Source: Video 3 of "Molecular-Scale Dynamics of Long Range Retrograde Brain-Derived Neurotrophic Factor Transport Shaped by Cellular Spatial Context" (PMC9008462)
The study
The authors grow dorsal root ganglion sensory neurons from E14 rat embryos in microfluidic devices that separate axon endings from cell bodies. They give the growth factor BDNF, bound to quantum dots (BDNF-QD), to the axon endings and track single dots in different parts of the neuron.

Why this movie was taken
It is the live-imaging example for axons in the cell body compartment, matched by file number and text; no label in the frames names the region. The axon endings received 250 pM BDNF-QD655 for 10 min, and cells were imaged at 37°C within the next 2 h. Grey/white signal is QD fluorescence at one fixed z plane; axons are not separately stained. Coloured lines are computed tracks, numbered 1-8 on the "Sequence" bar; colour is track identity, not speed. Axes are in µm (field about 64 x 40 µm). The printed clock runs from 0 to about 45 s, about 0.06 s per frame. The last view is tilted, with time (t, s) as the vertical axis, over what appears to be a time-blended image. The direction of the cell bodies is not marked.

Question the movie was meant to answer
How do individual BDNF-QDs move, if at all, along axons in the cell body compartment, and does their motion change over time?

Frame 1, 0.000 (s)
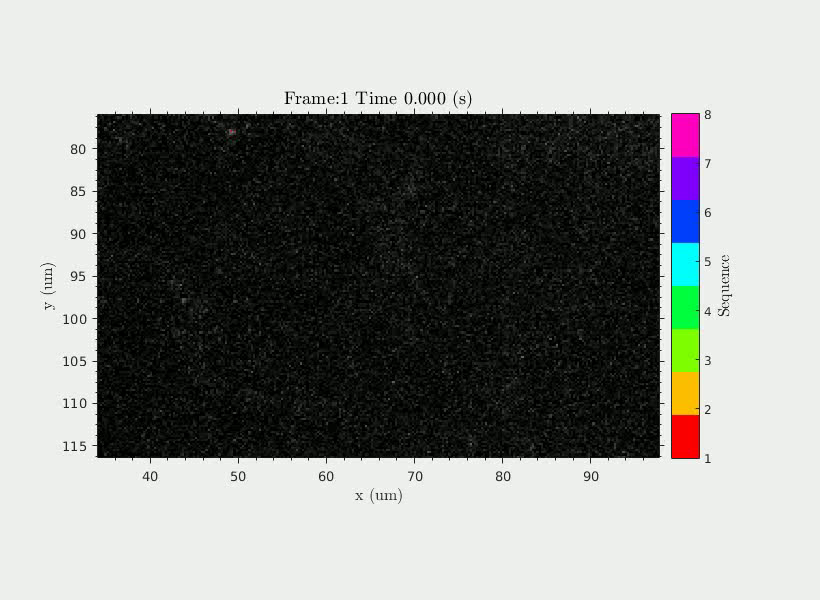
Sensory neurons of the dorsal root ganglion survive and adjust gene expression partly by reading growth factors at their distant axon endings. In work on these and other neurons, BDNF binds TrkB and p75NTR at the terminal, is internalised with its receptor, and the resulting signalling endosome is hauled by dynein toward the minus ends of axonal microtubules, which lie toward the cell body. Kinesins bound to the same cargo, microtubule obstacles or brief motor detachment can pause or reverse it. Here BDNF-QD was given only to the endings, so a dot in this compartment has most likely been carried the length of the axon inside such an organelle, although the frame cannot show the membrane, the receptor or the motor. The recording asks whether each cargo runs steadily, stalls or switches between the two near the end of its journey.

At the start, cargo is sparse: one compact BDNF-QD spot has been picked up by tracking, at the edge of the field, against near-background signal. That fits a low dose delivering few endosomes. Fainter diffuse patches may be out-of-focus dots or cell autofluorescence. The unstained axons are invisible, so their paths must be inferred from cargo movement, and one frame cannot yet tell whether this dot is moving.

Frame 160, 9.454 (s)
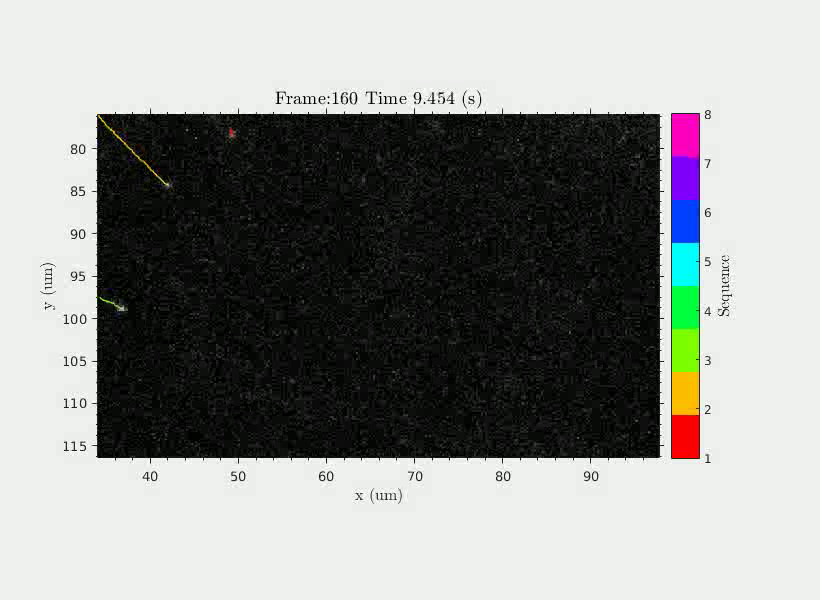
BDNF-QD cargoes are now being carried along axons, while the first remains held in place. The first dot has jiggled within about 1 µm for over 9 s. It may be a stalled or tethered endosome, although a dot stuck to the cell surface or substrate would look the same.

The second enters at about 0.6 s and covers roughly 11 µm along a nearly straight path, in stop-and-go fashion: bursts of about 2–3 µm/s are broken by stops at about 1.3–2.2 s and 3.3–5.3 s. Diffusion would not give such a persistent path, so it is probably motor-driven along microtubules. It resumes the same course each time, so it probably stays in its axon through brief obstacles or motor disengagement. Retrograde cargoes in other rat DRG axons also stop fully for seconds and then go on in the same direction (PMC11785820).

The third enters at about 8 s on a separate path, moving about 3 µm at roughly 2 µm/s. In line ahead of it, a fainter, untracked dot has been travelling since the start at about 1.6 µm/s, so that axon already carried traffic. All three head broadly the same way at speeds like those of retrograde endosomes in DRG axons (mean about 1.9 µm/s, PMC4674899), but the cell body direction is unmarked.

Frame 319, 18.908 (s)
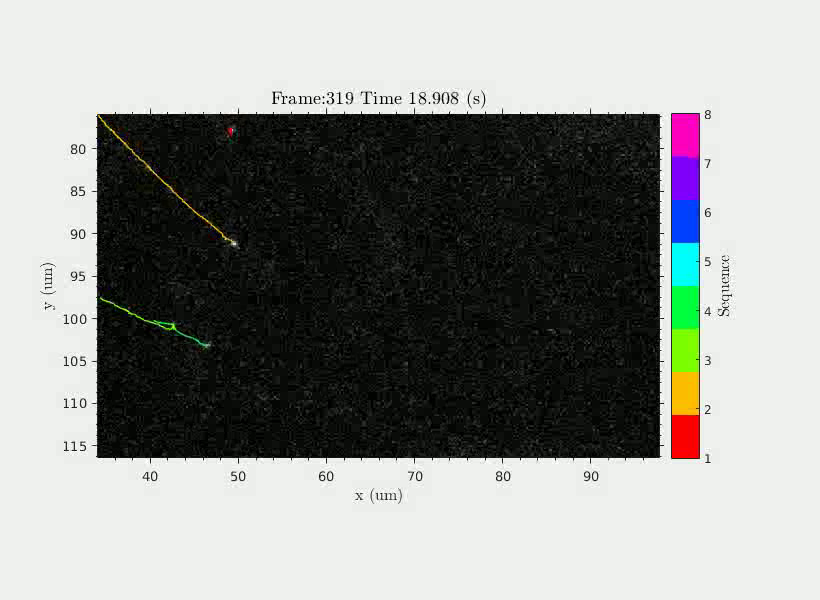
Neighbouring BDNF-QD cargoes now stop and start independently, so their transport seems to be set locally, by each cargo's motors and track, rather than by a neuron-wide switch. The second cargo advances about 10 µm along its path, averaging 1.1 µm/s. It mostly runs at 1–2 µm/s but stops almost completely from about 16.6 to 18.5 s before moving off again without reversing, perhaps because it met an obstacle or its motors lost their grip.

The third cargo nearly stops from about 10 to 12.9 s, then runs again at roughly 2.4 µm/s. Meanwhile a fourth, about half as bright, appears about 3 µm ahead inside the field, so it probably came into focus, and it halts at about 14 s. The third reaches it at about 15.2 s. A bright spot then leaves along the third's line without slowing, while a dim glow stays where the fourth had halted. The departing spot carries the fourth's track label, but its brightness and speed match the third's, so the identities were most likely swapped and one cargo overtook a stalled neighbour, on one axon or two touching ones.

The first dot stays put, so the moving cargoes do not reflect drift.

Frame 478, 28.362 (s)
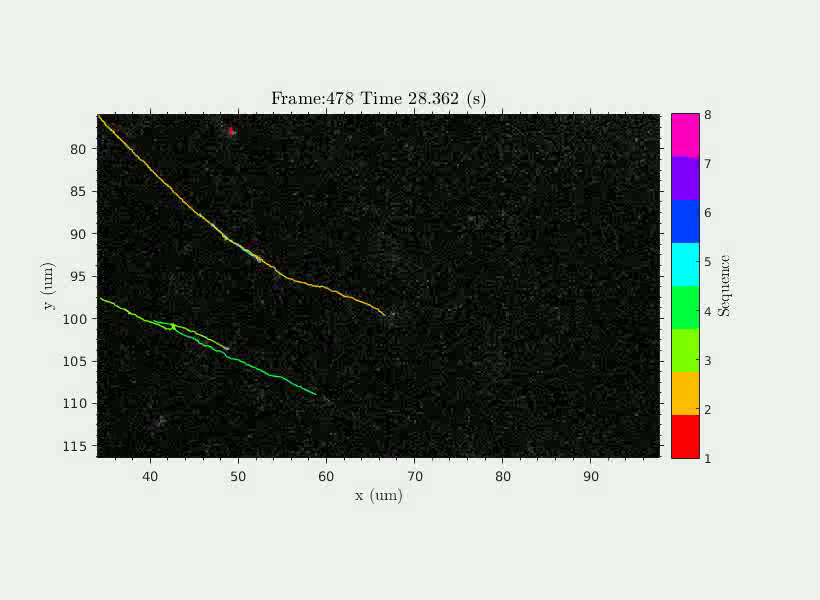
Several BDNF-QD cargoes are now using the same routes in the same direction, as expected if dynein-driven endosomes follow microtubules that all point one way. The second cargo recovers from its stop to average about 2 µm/s over some 20 µm, and its fastest stretch, near 3 µm/s, comes as its path bends, so the curve does not hinder it. A fifth cargo, faintly visible on this route since about 16 s, is tracked from about 23 s and retraces roughly 8 µm of it, which suggests the same axon or a tightly bundled one. It slows to about 0.8 µm/s as it nears the place where the second had stopped, then quickens beyond it, hinting at a local feature of the track.

The overtaking cargo, labelled fourth, averages about 1.6 µm/s, slowing near 24 s and then recovering. Its track ends at about 27.4 s, but a faint spot moves on, so it probably left focus rather than stopped. The overtaken cargo, carrying the third's label, still glows dimly at the meeting point until about 25 s. After roughly 11 s in place it leaves at about 2 µm/s, on a course less than 1 µm from the other's, so its hold was reversible.

Another dot has entered along a steep line from the field edge since about 25.5 s. The first dot remains in place.

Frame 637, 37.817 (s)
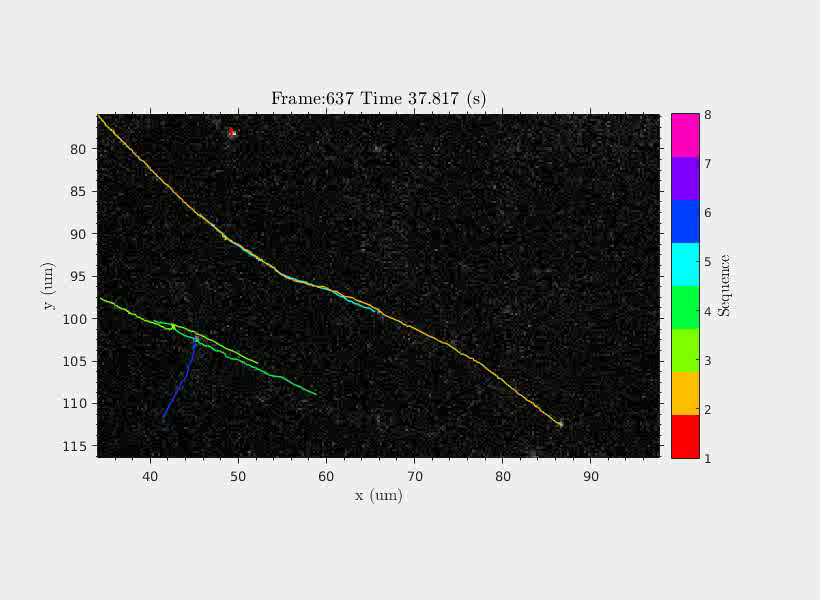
The second BDNF-QD cargo has settled into its fastest sustained run, covering about 23 µm. After a half-second slowdown just before 30 s it holds near 2.7 µm/s, averaging about 2.5 overall. Clear track is one explanation; speed alone does not report how many dyneins are pulling, since endosomes in DRG axons appear to meet little drag (PMC4674899). The fifth cargo averages only about 1.6 µm/s, against about 2.2 for the second over the same stretch, mainly because it slows to about 1 µm/s at roughly 32.5–35 s where the second had run at 2.5–3. Delay at that point is therefore not fixed by the axon alone: each cargo's motors, microtubule or passing obstacles matter too.

A sixth cargo takes a different course, steeply across the others. After entering from the field edge it lingers near 110–111 µm on the y axis until about 32 s, covers some 6–7 µm by 35.5 s, then almost stops for about 2 s within 1 µm of the third and fourth cargoes' paths. A crossing axon or branch would explain the course, and contact there may have held it; its polarity is unknown.

The third and fourth tracks stop extending, but faint spots keep moving along the same line beyond both ends, so the cargoes probably drifted out of focus rather than stalled. The first dot remains fixed.

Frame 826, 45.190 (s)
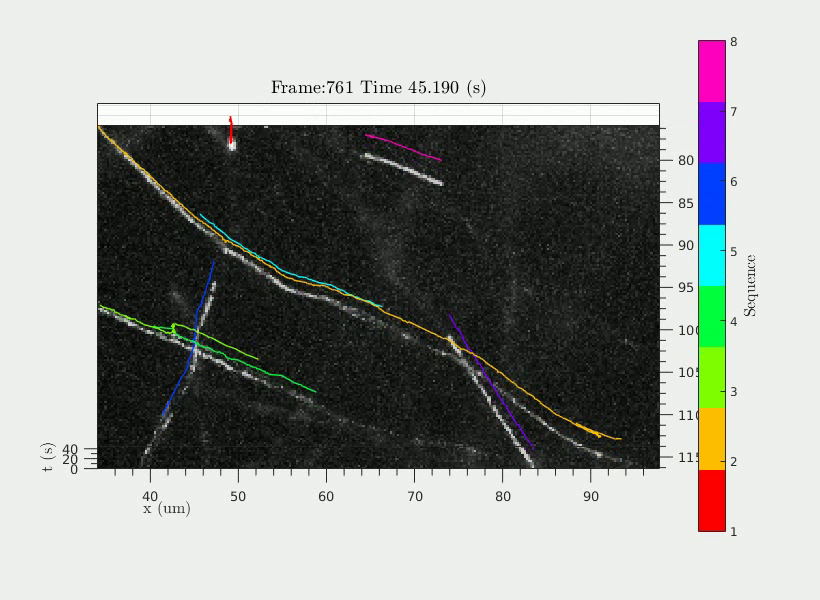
BDNF-QD cargoes keep moving in runs broken by stops, now along crossing routes. The sixth, held just short of the third and fourth cargoes' paths until about 37.3 s, crosses them at about 2 µm/s, so any hindrance there was brief. It slows again several µm beyond, creeping from about 40.5 to 43.5 s before advancing. Another dot enters behind it along the same line at about 40 s, so that crossing route is shared too. The seventh crosses the second's route at nearly 3 µm/s, fast but plausible for dynein, and slows afterwards. It heads almost opposite to the second, so either its axon is oriented differently or it moves with opposite polarity. The eighth appears inside the field, runs about 9 µm and also slows.

The second cargo's fast run ends near 91 µm on the x axis. It stops from about 39.3 to 41.5 s, backs up 2–3 µm within about a second, and advances again. The spot itself can be followed throughout, so the reversal is real. At nearly 3 µm/s it looks motor-driven, perhaps by kinesin, rather than a snap-back: elastic recoils measured in DRG axons last only about 0.15 s (PMC4674899).

In the time-blended view, signal continues beyond the fourth track, supporting lost detection rather than arrest. The first dot's upright time trace confirms that it stayed put throughout. Overall, most tracked cargoes progress persistently but at changing speeds.

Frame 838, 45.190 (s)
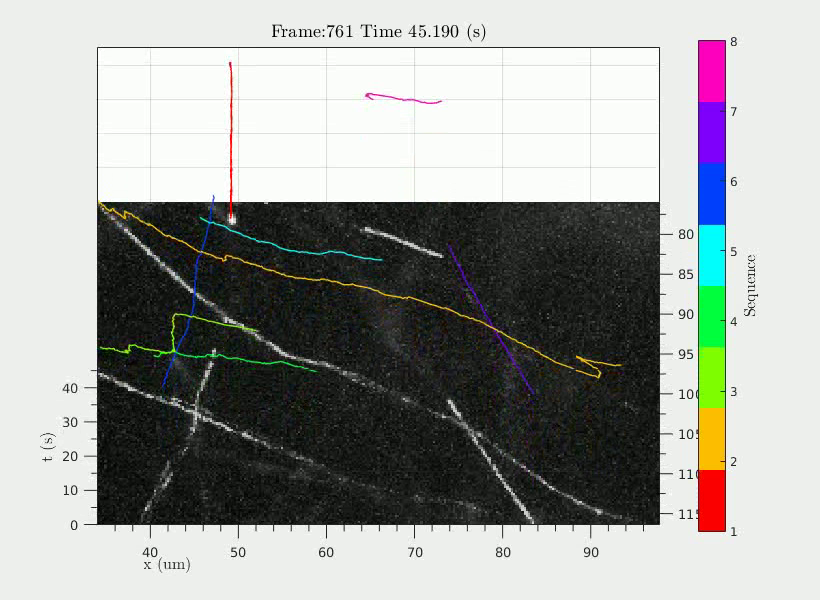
No new transport is recorded here: the clock stays at 45.190 s, and the steeper view only shows more of each cargo's time course. The BDNF-QD cargoes' histories mix sustained runs with holds. The third track rises vertically for roughly 10 s where it meets the fourth, so an endosome was held at one spot, perhaps detached from its motors or tethered, before leaving. Because the two labels probably swapped there, the vertical trace most likely continues the dimmer cargo that had already halted.

The second and fifth traces run nearly parallel, about 7–10 s apart, so their average speeds over the whole shared stretch are similar, near 1.5–1.6 µm/s, even though they pause at different places. A shared axon or microtubule bundle may therefore shape progress alongside each cargo's motors.

The second's backward step appears as a short, straight segment, as a slow, steady reversal would give; tilt stretches its apparent duration. The first trace stays vertical: that dot never travelled.

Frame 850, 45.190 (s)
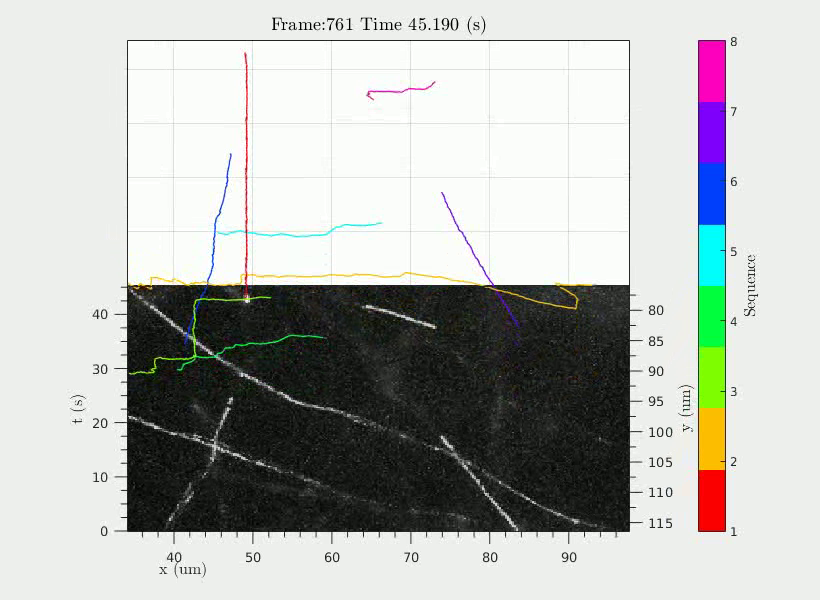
No further transport is recorded: the clock is stopped at 45.190 s, and turning the plot edge-on to time only separates holds from runs more clearly. The third BDNF-QD track still rises for roughly 10 s at the meeting point and then leaves briskly, as expected for an endosome that is held and then re-engages its motors. The fifth follows the second's route with a lag that narrows from about 9 to 7 s and then widens to about 10 s. The lag shrinks where the second had stopped and grows where the fifth slowed, so each cargo's own halts set the gap while the shared axon or bundle keeps the averages close.

The second's backward step points back along the path just travelled and is brief and steady. That fits a short run by opposing motors such as kinesin better than elastic recoil, which would be much quicker. The seventh rises almost straight, so its slowing was modest, without a hold. The first stays vertical throughout, fixed in place.

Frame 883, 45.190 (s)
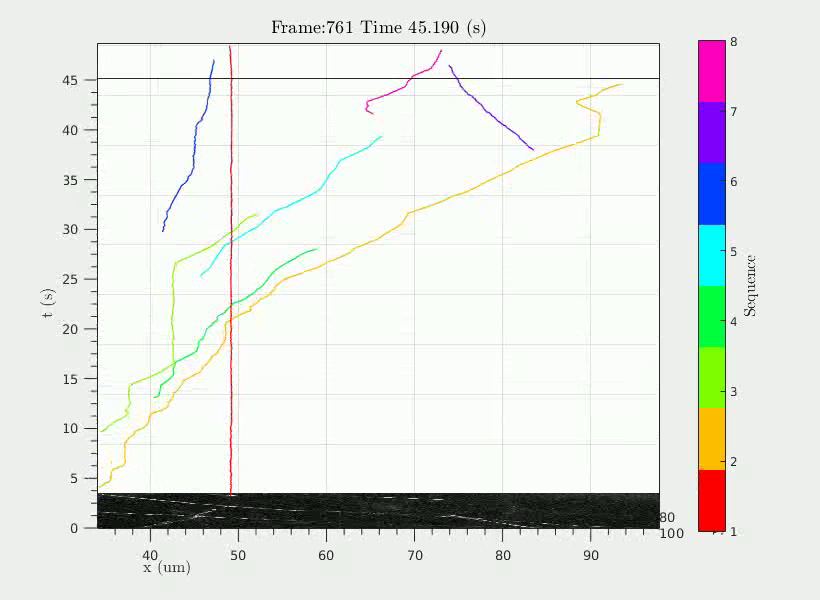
No new transport occurs: the clock remains at 45.190 s, but position plotted nearly straight against time shows that the BDNF-QD cargoes move in runs separated by holds or slow phases. The second cargo takes about 18 s, including three clear stops, to advance its first 15 µm along x, then covers about 42 µm in roughly 20 s, so it shifts from hesitant to sustained motion, perhaps as its motors engage more steadily or the track clears. It and the fifth both slow before 49 µm and quicken there, hinting at a local track feature, yet their later slow spots differ, which points to each cargo's own motors too.

The second cargo's reversal stands out: it holds near 91 µm for about 2 s, then steps back 2–3 µm within about 1 s before going forward. A pause followed by a rapid reversal on the same track is known for retrograde cargo in rat DRG axons, where loss of grip by one set of motors was suggested as an alternative to a simple tug-of-war (PMC11785820). The third track's hold of roughly 10 s stands out clearly, and the first never travels.

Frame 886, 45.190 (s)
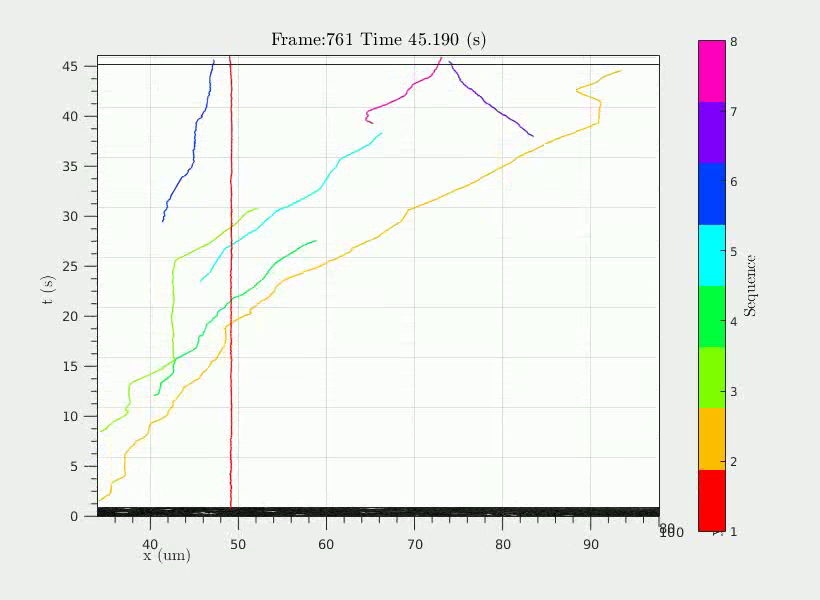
No further transport is recorded, but position set cleanly against time shows how one BDNF-QD cargo overtook another that had stalled. The third track arrives near 42.7 µm at about 15.2 s moving a little over 2 µm/s along x, and the fourth track leaves at almost the same slope. The fourth had already nearly stopped there about 1 s earlier, and its upright trace continues straight into the third's hold. With labels exchanged at that point, the dim cargo first called the fourth was held for roughly 11 s, until about 25 s, while the brighter third ran past.

Both were probably on one axon or two touching ones, and the stalled endosome did not block its neighbour, perhaps because they used different microtubules. That favours a hold set by the cargo's own motors or tethering over a general blockage of the axon.

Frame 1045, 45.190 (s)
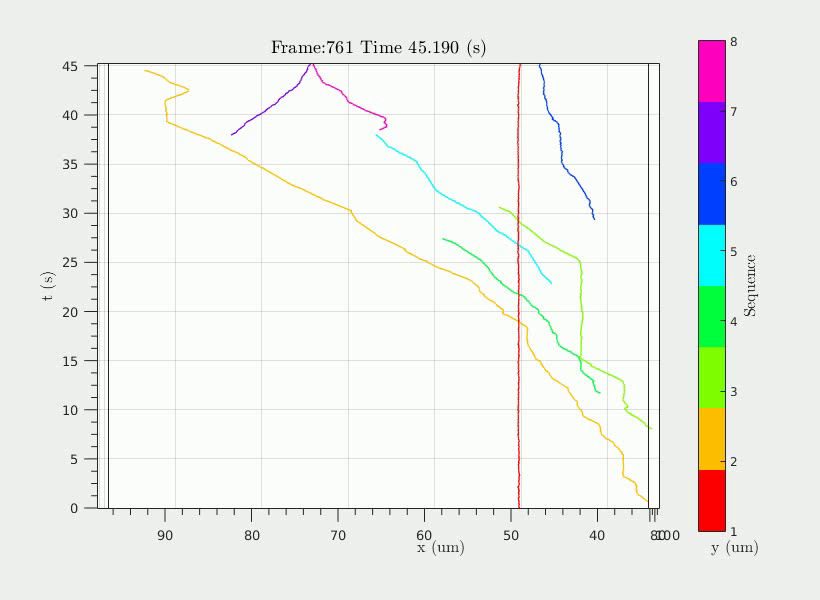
No new transport is recorded: the clock stays at 45.190 s while the plot turns to show motion along y and then x. The apparent meeting of the seventh and eighth BDNF-QD cargoes near 73 µm on x is only overlap in projection, because they end almost 20 µm apart in y and so probably lie on different axons. The sixth's upright trace is not a continuous hold either, as it travels about 17 µm, mostly along y, with a stop of about 2 s where it met the third and fourth cargoes' paths.

The seventh moves down both axes while the second climbs both, so their headings are nearly opposite, within about 30°. An axon looping back or coming from elsewhere could explain it under dynein, but outward, kinesin-driven transport cannot be excluded: in DRG neurons given NGF at the axon endings, a minority of labelled vesicles also moved outward (PMC4735336).

Along y, the third track steps back by well under 1 µm at the meeting point, to the level where the fourth had stalled, as a swap of labels would produce. The first dot shows only jitter on either axis.

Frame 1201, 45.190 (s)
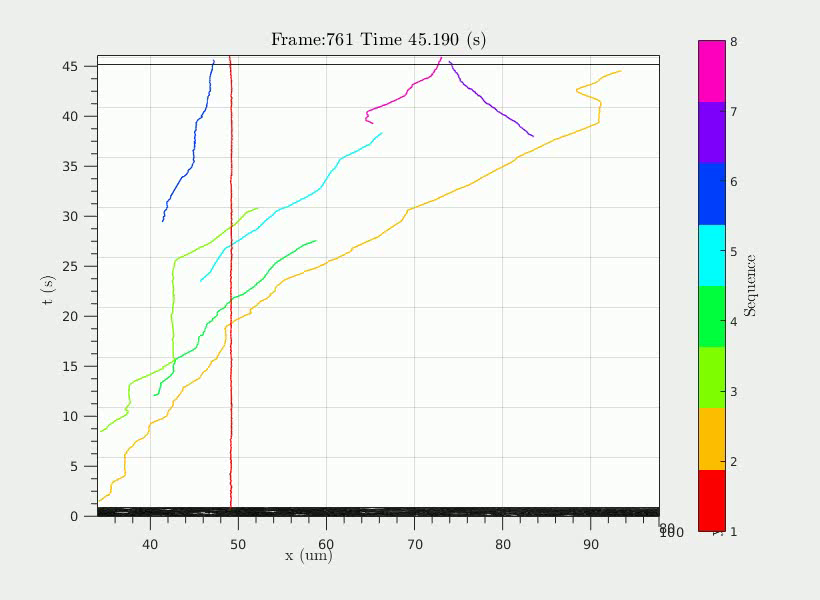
No further transport is recorded, as the clock is still at 45.190 s, but seeing the same tracks along y and then x sorts genuine stops from changes of direction. The second BDNF-QD cargo stalls on both axes for about 2 s, at roughly 16.6–18.5 s, near 48.5 µm on x. The fifth slows to about 0.8 µm/s approaching almost the same place at 24–26 s, then quickens, but never stops fully. Two cargoes hesitating there, 8–9 s apart, suggests a lasting but passable feature such as a microtubule end or a narrow point, with each cargo's motors deciding how long it waits.

The first dot wobbles by up to about 1 µm along y but hardly along x, as a loosely tethered endosome might; it lies about 2 µm inside the field, so clipping is an unlikely cause. The held third track is smoother along y, which argues against stage vibration and suggests tighter restraint there.

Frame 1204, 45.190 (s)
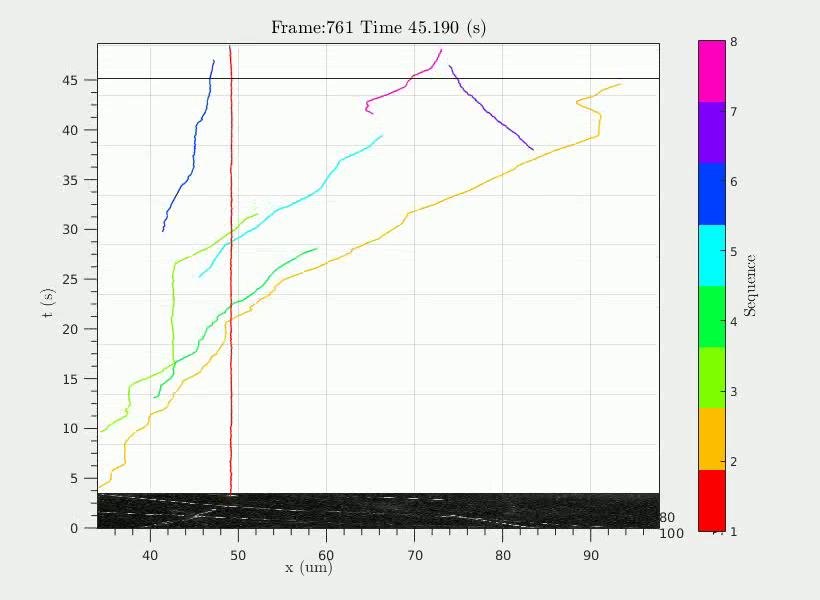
No further transport is recorded: the clock stays at 45.190 s, and only the viewing tilt changes. The traces show that the eighth BDNF-QD cargo did not start with a clean run. It stepped back by roughly 1 µm along x and hesitated, together for about a second, before running about 9 µm forward. Such a start fits opposing motors briefly prevailing or dynein re-engaging after detachment; the spot itself makes the step, so it is unlikely to be a tracking error alone.

Tracking of the fifth ends near 66 µm on x only about half a second before the eighth appears near 65 µm, so they could look like one cargo picked up again. The tilt shifts their traces by different amounts, placing them about 20 µm apart in y and so on separate axons. The time-blended signal forms a few near-straight streaks matching the tracked routes, supporting transport confined to axons. The first dot remains fixed.

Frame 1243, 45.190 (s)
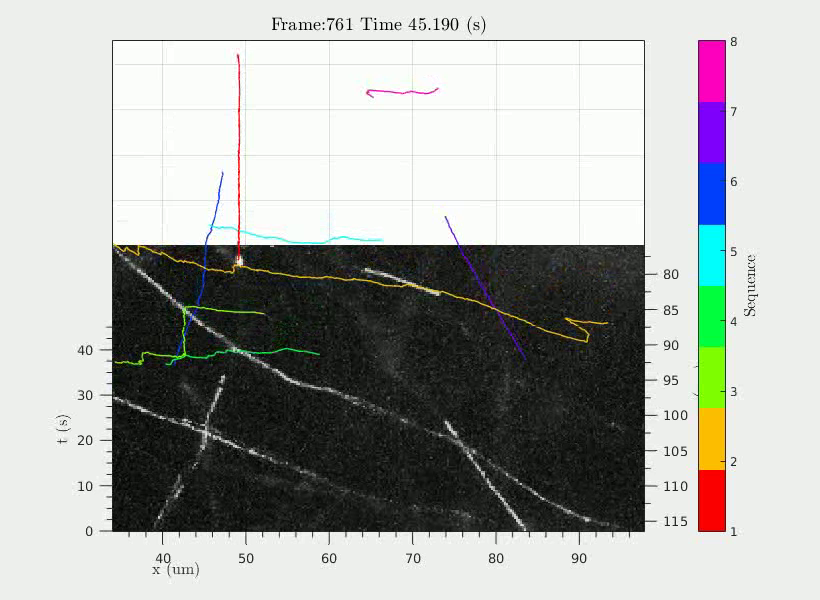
No further transport is recorded, as the clock remains at 45.190 s, but tilting toward the image plane shows how unevenly the axons carry BDNF-QD cargo. The second and fifth cargoes' route and the third and fourth's appear as long, gently curved streaks, while the eighth leaves one short, isolated streak. That streak lies nearly 20 µm in y from where the fifth was lost, strengthening the case for separate axons. Sparse loading of individual endings could explain such traffic.

The third and fourth cargoes' route continues about 15–20 µm past the fourth track's end but dims. Faint spots had been moving along that stretch after tracking stopped, so the axon probably leaves the fixed focal plane while transport goes on. Signal on the second's route is also weaker midway, yet transport was tracked through it, so dimming need not mean arrest.

The third track's roughly 10 s hold leaves no patch as conspicuous as the fixed first dot. A faint glow did stay there during the hold, so this reflects a dimmer cargo and a shorter stay rather than an absent one.

